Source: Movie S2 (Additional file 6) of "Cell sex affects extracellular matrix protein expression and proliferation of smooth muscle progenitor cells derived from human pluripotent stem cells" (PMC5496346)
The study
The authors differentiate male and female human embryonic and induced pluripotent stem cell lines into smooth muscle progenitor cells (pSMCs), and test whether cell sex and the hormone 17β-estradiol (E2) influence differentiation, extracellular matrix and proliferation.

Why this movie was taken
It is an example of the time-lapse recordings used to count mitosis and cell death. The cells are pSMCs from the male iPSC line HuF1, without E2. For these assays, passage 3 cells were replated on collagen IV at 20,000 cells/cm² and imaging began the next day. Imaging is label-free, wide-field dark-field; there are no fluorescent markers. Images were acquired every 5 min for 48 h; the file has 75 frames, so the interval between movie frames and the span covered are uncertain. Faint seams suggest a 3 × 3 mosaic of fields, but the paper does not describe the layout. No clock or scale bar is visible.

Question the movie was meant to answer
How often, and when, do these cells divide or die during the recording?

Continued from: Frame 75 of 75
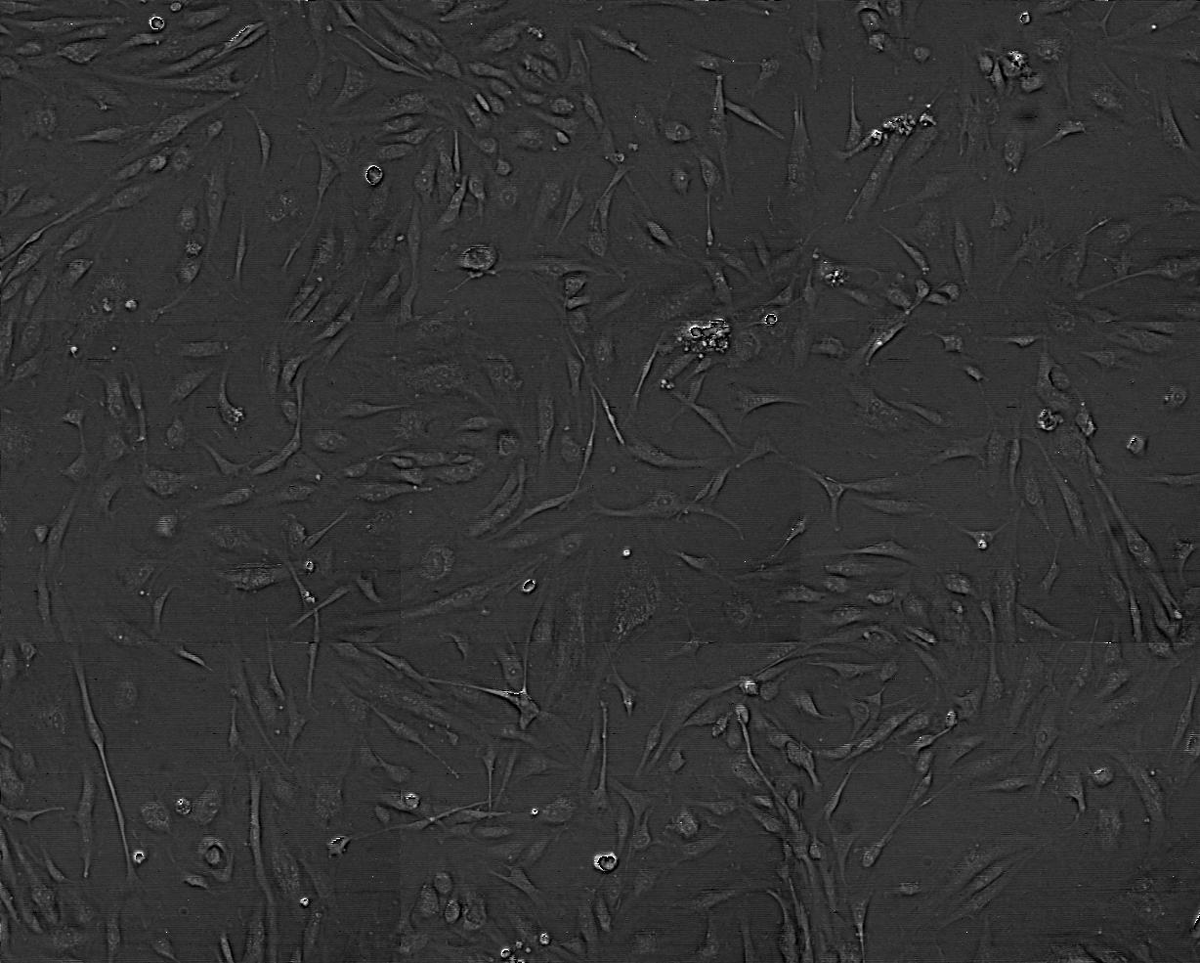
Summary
The progenitors cycle between two mechanical states. Spread on collagen IV, they migrate and extend processes. For mitosis, they round up, divide and respread. In dying cells, rounding leads instead to blebbing, granularity or fragmentation. Dark-field shows both kinds of rounding because compact cells refract strongly, so only the sequence separates them.

At frame 1 the cells are sparse. If 75 frames span 48 h, frames are about 39 min apart, and all times rest on that. Rounding, cleavage and respreading within one to three frames (roughly 40–120 min) fits this better than 5 min per frame. Probable divisions run from the first frames to the end. Cell-covered area rises about 1.5- to 2-fold, depending on the contrast cut-off, with little of the rise before frame 23; bare substrate remains. Division therefore probably outpaces loss, although spreading and migration into the field could contribute. Dying or dead bodies persist for many frames and are carried by neighbours: the large right-middle body lasts from frame 1 to 75, granular, then ring-edged, then granular again. The best-ordered deaths fall between about frames 50 and 75 (32–48 h), including one very large cell that probably fails mitosis.

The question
The movie answers this partly. It clearly shows that cells divide from early on until the end, and that death leaves slower, longer-lasting traces. My notes hold at least fifteen probable divisions and about half a dozen well-followed deaths, but these are examples, not a census, and give no rate. The deaths are surely undercounted: a crude count finds about sixty strongly refractile bodies that each last eight frames or more, arising in every part of the movie, though some are debris or pieces of one cell. It is therefore not shown that death is rare. The firmest divisions pass through sphere, paired lobes and respreading (frames 36–38, 45–48, 65–67, 68–72). The firmest deaths are the beaded cell (57–63), the knobbly body (50–61) and the large cell (56–75). Cleavage often falls between frames, daughters are rarely traceable, and interphase cells that lose adhesion can round by the same actomyosin route [PMC10165398], so a brief sphere alone is not a division. Some compact bodies predate imaging. The original 5-min images would be needed for counts and timing.

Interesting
First, the large upper-middle cell rounds to about 1.7 times the usual mitotic diameter, switches between one and two lobes, then fragments (frames 56–75). This could be death of a polyploid cell after mitotic arrest or a regressed cleavage. I am fairly confident of death, less of its cause. Histone and tubulin reporters, a caspase sensor and karyotyping would test it.

Second, another large cell, in the lower-middle field, becomes lobed, then spread cells occupy its site (frames 69–72). Lobing may therefore be reversible cortical instability or abnormal cleavage, which would inflate death counts. Confidence is moderate to low, since the cell could have detached. Five-minute tracking with annexin V, a membrane marker and a nuclear marker would decide.

Third, compact groups of parallel cells become conspicuous (frames 51, 65, 75), and several cells round together in the right-middle field (frame 68). The groups may be sister families aligned by contact, sharing cycle timing. The grouping is clear, but its origin is a guess. Lineage tracing with a FUCCI cycle reporter, compared against randomised positions and times, would test this.

